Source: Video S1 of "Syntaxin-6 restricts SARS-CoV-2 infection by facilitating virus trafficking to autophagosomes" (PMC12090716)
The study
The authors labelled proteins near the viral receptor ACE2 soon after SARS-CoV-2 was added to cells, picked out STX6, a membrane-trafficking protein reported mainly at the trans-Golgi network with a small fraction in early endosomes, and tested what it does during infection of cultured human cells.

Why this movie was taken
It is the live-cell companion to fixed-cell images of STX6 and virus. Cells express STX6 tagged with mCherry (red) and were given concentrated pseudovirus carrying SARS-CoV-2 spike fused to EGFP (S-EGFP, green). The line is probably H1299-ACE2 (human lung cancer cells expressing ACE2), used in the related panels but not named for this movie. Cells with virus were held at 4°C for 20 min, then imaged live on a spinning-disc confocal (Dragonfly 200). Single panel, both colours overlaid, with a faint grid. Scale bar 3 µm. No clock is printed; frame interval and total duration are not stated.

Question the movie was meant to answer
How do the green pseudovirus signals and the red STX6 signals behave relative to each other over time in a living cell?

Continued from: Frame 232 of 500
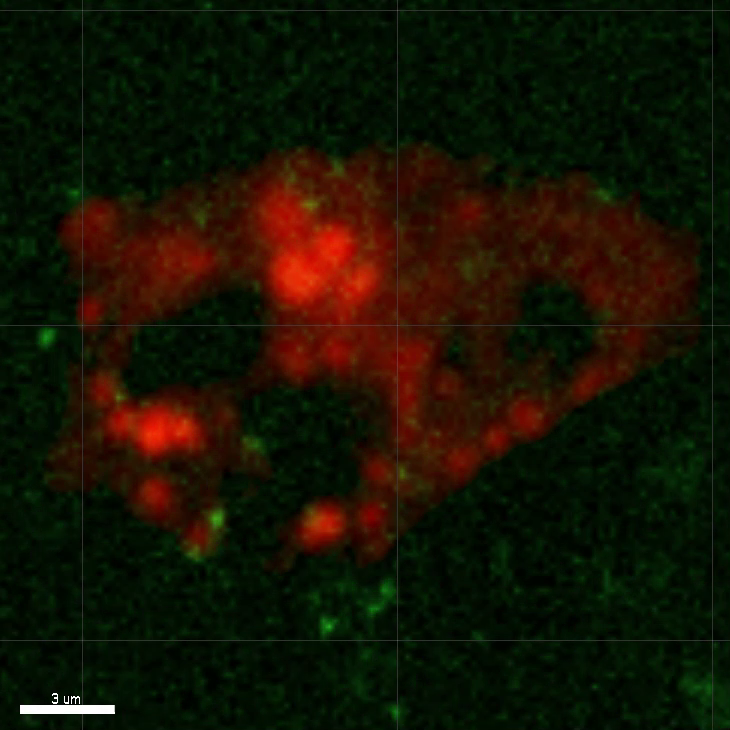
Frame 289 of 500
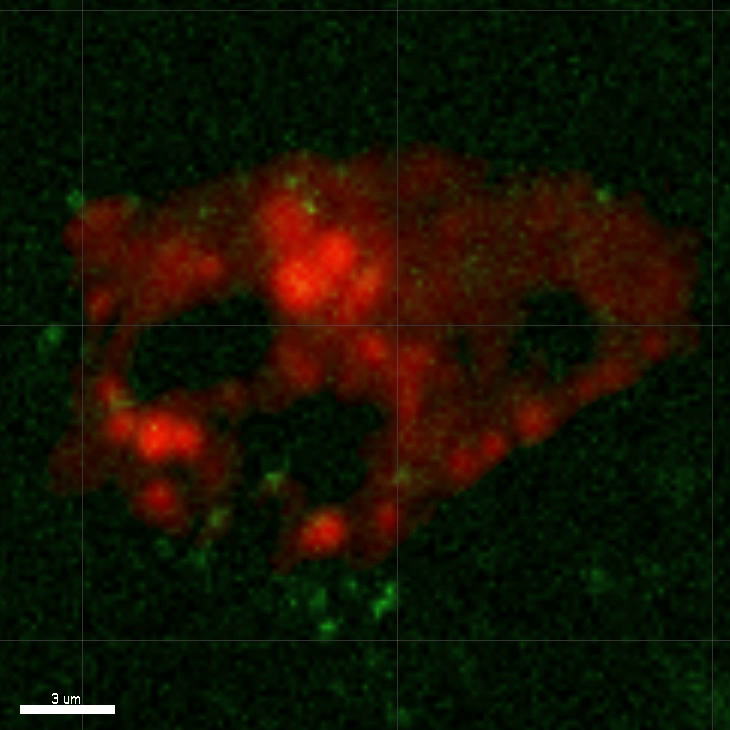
The STX6 carrier's contact with virus proves transient: early in this interval it vanishes from beside the left-hand punctum, leaving only faint STX6 haze, while the S-EGFP stays and later dims. The carrier may have moved on, left focus or fused. Its disappearance without the particle weakens my docking reading and favours a passing visit.

The inner S-EGFP spot abandoned by that carrier now makes a long journey: it creeps along the cytoplasmic tip, then moves farther, over 1 µm in all, and ends at a thin STX6-hazed projection above the oval. No bright compartment carries it, so a particle dragged by a remodelling cell extension is more likely than vesicle transport. Meanwhile the strand joining the lower-left and central clusters reconnects and persists.

On the oval, S-EGFP persists toward the upper rim at varying strength, rather than at its bright centre. The oval moves too little to tell cargo from a particle resting against it or at another depth. Across the lower gap, an STX6 body brighter than the earlier dim one moves up to the S-EGFP spot there and remains beside it, another case of STX6 membrane coming to virus.

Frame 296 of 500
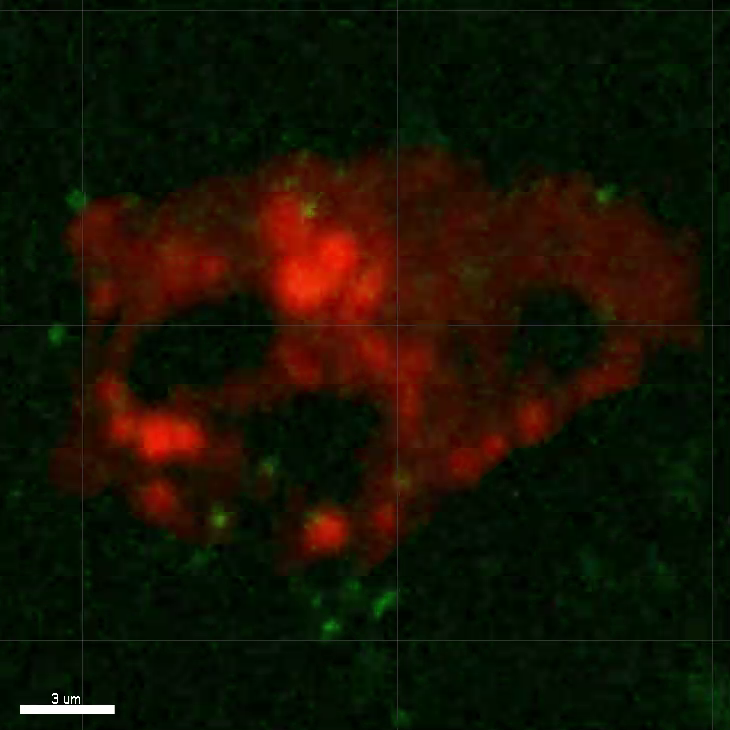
The virus particles outlast the STX6 visits. The left-hand punctum, where the carrier had passed and then vanished, brightens again as a compact spot in the same place, with only faint STX6 haze around it and no carrier. Its earlier dimming was therefore probably a small depth change or image noise, not loss of spike by fusion or quenching.

The particle in the inner gap drifts back about 0.4 µm, away from the projection above the oval. A faint STX6 patch lies just below it and now looks detached from that projection. A particle hanging on a flexing cell extension still explains this better than vesicle transport.

The oval stays put, and weak S-EGFP again tints its upper rim; without movement it cannot separate surface contact from cargo. The other STX6 compartments hold their arrangement, and their smoother outlines are probably compression rather than fusion.

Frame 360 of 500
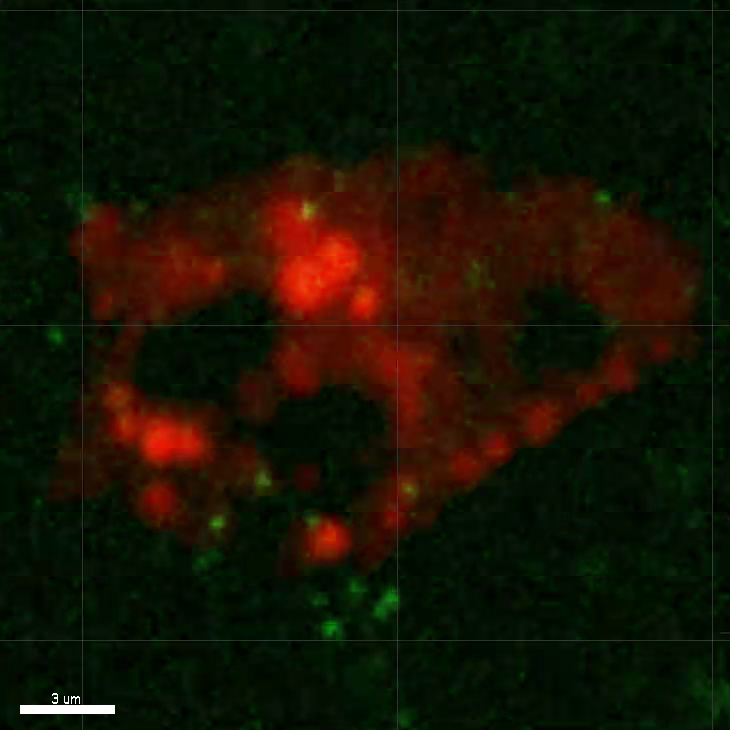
The virus particle at the tip of the inner gap loses its STX6 neighbour. The particle wavers by about half a micrometre along the cytoplasmic edge, and a small STX6 body becomes distinct against its side. That body then moves about 1 µm into the gap without the particle. Motor-driven traffic or a breaking membrane extension could do this; either way, contact again ends without joint transport. A body inside the dark gap suggests that very thin cytoplasm may cross it, so it may not be wholly empty space.

The central cluster's right arm compacts into a distinct round body, by shortening or budding, and the weak S-EGFP long seen on its upper part goes with it, shifting by roughly half a micrometre. This is the first sign of virus moving with a bright STX6 compartment, although the signal is faint and inside cannot be told from against. The strand between the lower-left and central clusters breaks again, leaving a rounded STX6 body on the central side, as a retracting bridge would.

The left-hand punctum and the one beside the upper lobes hold position. On the oval, S-EGFP stays at the upper rim, about 0.7 µm from the oval's centre, favouring adjacent virus over internal cargo.

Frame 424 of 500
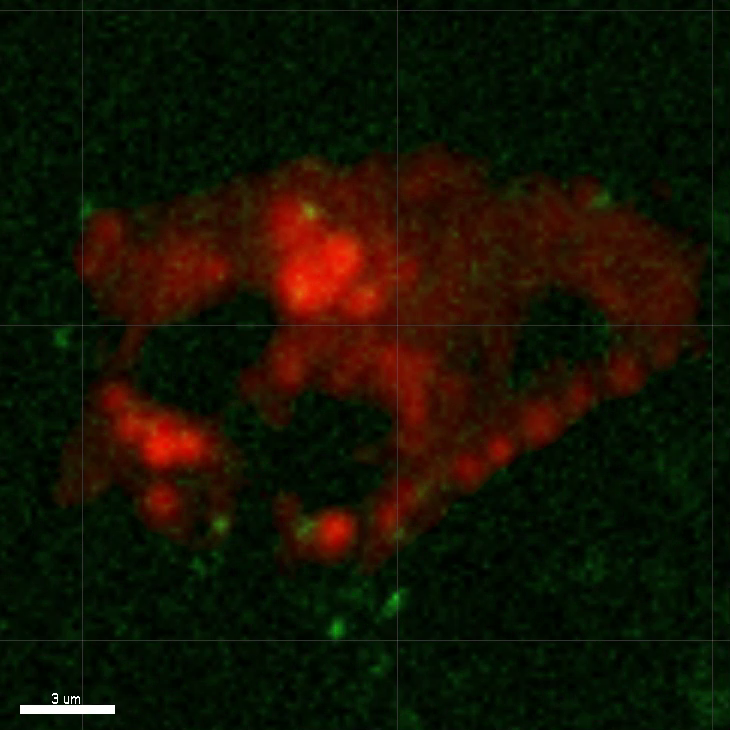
The virus particle at the inner gap crosses to the oval STX6 compartment, travelling about 2 µm, the longest virus movement so far. A faint STX6-bearing extension from the lower-left cluster lengthens toward the oval with the particle at its tip. It then thins and breaks on the lower-left side, and its far part is left beside the oval, with S-EGFP against the oval's flank. This is the largest joint movement of S-EGFP with STX6 signal, but the partner is dim haze rather than a bright compartment. A surface-bound particle carried by a remodelling cell extension is therefore likeliest, though a small STX6 carrier is possible. The arriving S-EGFP now blends with the signal already at the oval's rim.

The oval itself shifts by about half a micrometre partway through and then partly returns, while the older S-EGFP at its rim does not keep pace. That argues against this S-EGFP being cargo inside the oval.

The small STX6 body in the gap disappears without the particle. The gap now opens outside, again favouring space between extensions. The central cluster's round body merges back into its outline, so my suggestion that it budded is weaker. The left-hand punctum and the one by the upper lobes hold position.

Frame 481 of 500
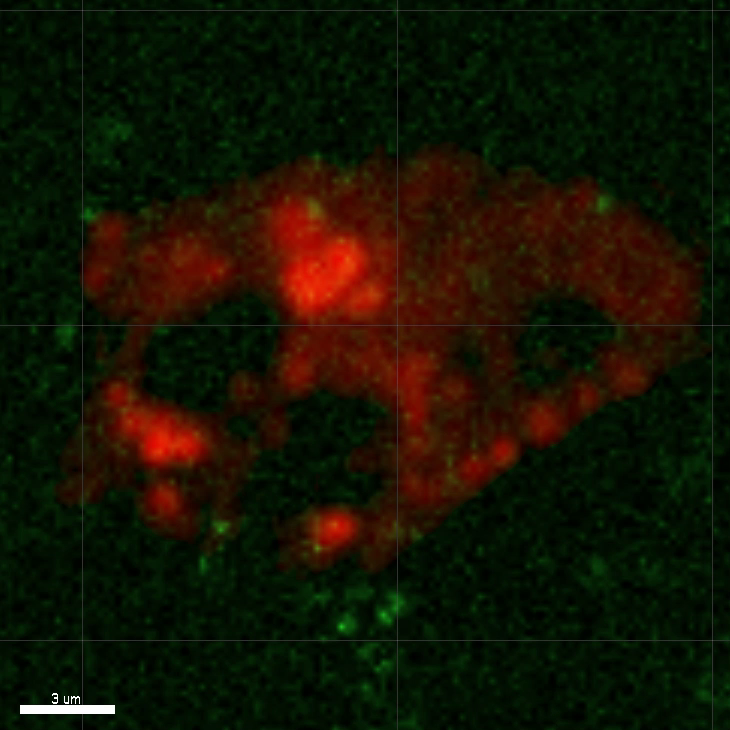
The cell rebuilds its bridge between the lower-left and central STX6 clusters. A faint STX6-bearing projection grows from the central side, breaks into two dim swellings, and by the end links through thin haze to the lower-left cluster, enclosing a small pocket. Gradual growth from both sides favours a remodelling cytoplasmic extension over a carrier crossing. Another thin extension widens down to the left-hand S-EGFP punctum, which barely moves, so again STX6 signal comes to virus.

The S-EGFP that reached the oval does not keep its place there. Early on, its distinct patch on the left flank fades while the STX6 haze beside it shrinks back; the oval then stretches into a slanted body with only weak S-EGFP at its lower-left end. The particle may have left focus or slid along the membrane; uptake or spike loss is not shown. This makes stable docking less secure.

Outside the cell, S-EGFP resolves into more spots, probably a clump loosening or particles entering focus.

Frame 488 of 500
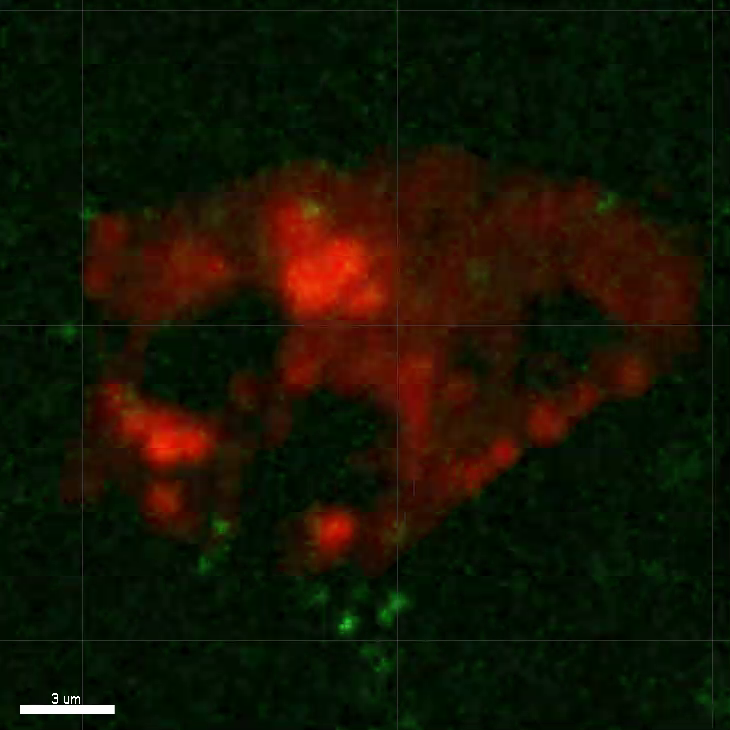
The cell largely holds its arrangement over this short interval. The rebuilt bridge between the central and lower-left STX6 clusters keeps both dim swellings in place, which again favours a cytoplasmic extension over passing carriers, and no compartment clearly travels.

The virus stays put too. The left-hand S-EGFP punctum and its fainter neighbour remain at the tip of the thin STX6-hazed extension, and the spots outside the cell keep their positions, so those are probably settled particles rather than noise or a clump still dispersing.

The oval looks more compact, and weak S-EGFP now tints its left flank rather than only its lower-left end. Similar tint returns at the far end of the lower-left cluster. Both are diffuse and the image is strongly compressed here, so neither shows virus moving along, or entering, an STX6 compartment.

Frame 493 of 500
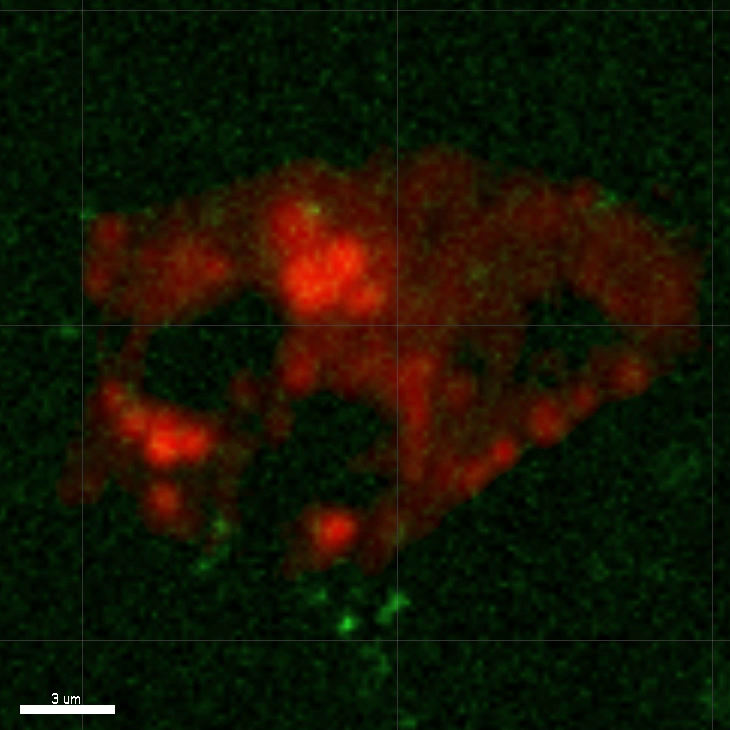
The cell holds its arrangement because this is one recorded moment held on screen: no STX6 compartment travels and no virus particle moves, and this is not evidence that membrane traffic or entry has paused.

The sharper image at the end refines the picture. Both dim swellings of the bridge between the central and lower-left STX6 clusters persist, but the haze linking them to the lower-left cluster is patchy, so my earlier reading of a rebuilt, continuous bridge is less secure. The oval has a bright core with a dimmer STX6 shoulder, and the S-EGFP tint I noted on its left flank is no longer distinct, so it was probably compression or noise. S-EGFP persists beside the central cluster's upper lobes. The left-hand punctum looks slightly fainter only because of image coding, so this does not show uptake or fusion.

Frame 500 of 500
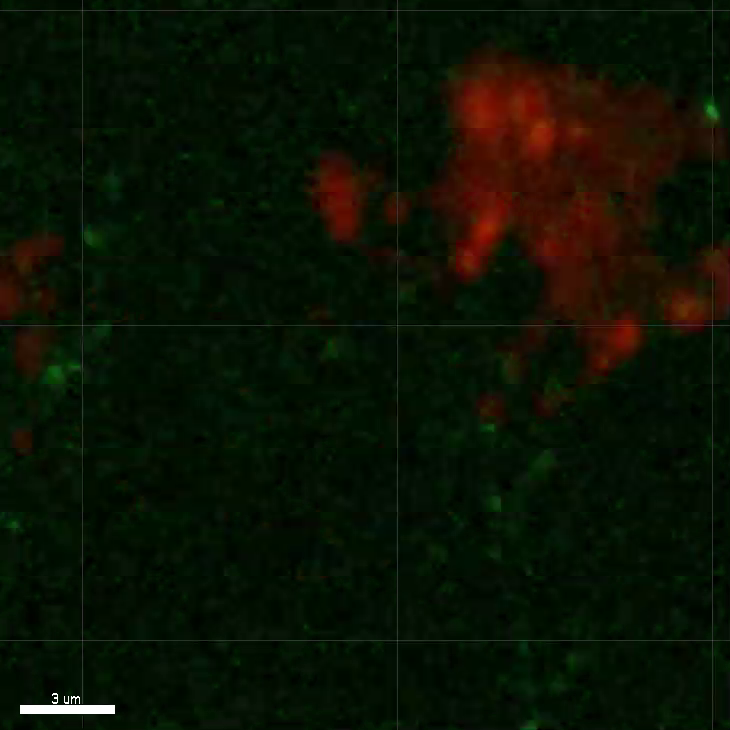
The movie most likely cuts to another field or recording here, so this change should not be read as the cell collapsing or moving. Every STX6 compartment and its surrounding haze has been replaced at once, along with the virus spots outside the cell, which had barely moved before. A large stage shift or time gap is possible, but no landmark connects the two scenes.

The cells now in view repeat the general pattern. STX6 sits in blocky and rod-shaped compartments within a weaker haze, with smaller bodies near thin, apparently fragmented margins, while most S-EGFP lies outside or along the edges. One bright punctum sits at a cell's outer edge and others lie beside STX6 patches of a separate cell portion. A few STX6 bodies have a mixed tint that could be overlapping virus, but compression is heavy and one image cannot show joint movement.

For the first cell, the record therefore ends with repeated contacts between virus and STX6 membranes and a few weak cases of joint movement, but without proof that virus lies inside an STX6 compartment.

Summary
Spike binds ACE2 at the cell surface, while the SNARE syntaxin-6 (STX6) helps carriers fuse between endosomes and the trans-Golgi network. Virus can therefore meet STX6 membranes only if it is taken up or they approach the membrane holding it. The movie prints no clock, and each recorded image is held for 12–13 frames, so frames 1–499 contain 39 time points.

At frame 1, STX6 filled blocky compartments in a perforated cell, with most S-EGFP outside or along its edges. Between frames 40 and 78, a lobe left the lower-left STX6 cluster and was taken up by the nearby oval, which stayed larger until it compacted around frame 168. By then the oval had moved about 1.6 µm onto a virus punctum. By frame 232, a carrier from the lower-left cluster had travelled about 2.6 µm to and past another punctum; it then disappeared while the virus remained. Between frames 360 and 424, S-EGFP moved about 2 µm with a dim STX6-bearing extension, most likely on its surface. Its distinct patch beside the oval had faded by 481. Frame 500 is probably another field.

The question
The movie answers the question partly. STX6 compartments are mobile and change shape, whereas most S-EGFP is nearly stationary once the slow drift of the whole field (almost 1 µm in all) is allowed for. Contacts usually form when STX6 membrane reaches virus (168, 232) and often end without joint transport (245, 360). S-EGFP at the oval's rim persists from about 142 to 424, but stays behind when the oval shifts half a micrometre (385), so it is probably adjacent. Two weaker S-EGFP signals do stay with STX6 membrane and appear to shift with it (item 1). The movie supports proximity, repeated contact and some joint movement, but does not show virus inside STX6 compartments or establish STX6-dependent entry.

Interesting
1. Faint S-EGFP sits on the upper part of the central cluster's right arm from frame 1 and shifts roughly half a micrometre with it as the arm compacts (283–347). Right of the lower gap, another spot shifts about 0.9 µm with a dim STX6 body (104–168), and a brighter STX6 body later joins it (by 245) and stays within about 0.4 µm to around 398. They could be virus in or docked on STX6 membranes, or overlap in depth. Confidence: moderate for lasting overlap, low for cargo. Test with 3D tracking and a dual-labelled virus reporting uptake and fusion.

2. Virus seems to ride thin, remodelling cell extensions (232–289, 360–424), which could bring surface particles toward the cell body; papillomavirus pseudoviruses show directed transport along actin-rich protrusions [PMC2518865]. Confidence: moderate. Test with a membrane dye, actin inhibition and a surface-accessibility assay.

3. Several S-EGFP puncta on the cell lose about 30–60% of their signal, while most measured spots off the cell keep theirs. Exceptions are one spot at the cell's edge that does not fade and a clump near the edge of the field that does. Acid quenching (EGFP has a pKa near 5.9 [PMC4207750]), spike dispersal or a focus change could explain it. Confidence: low. Test with an acid-stable tag and blocked endosomal acidification.

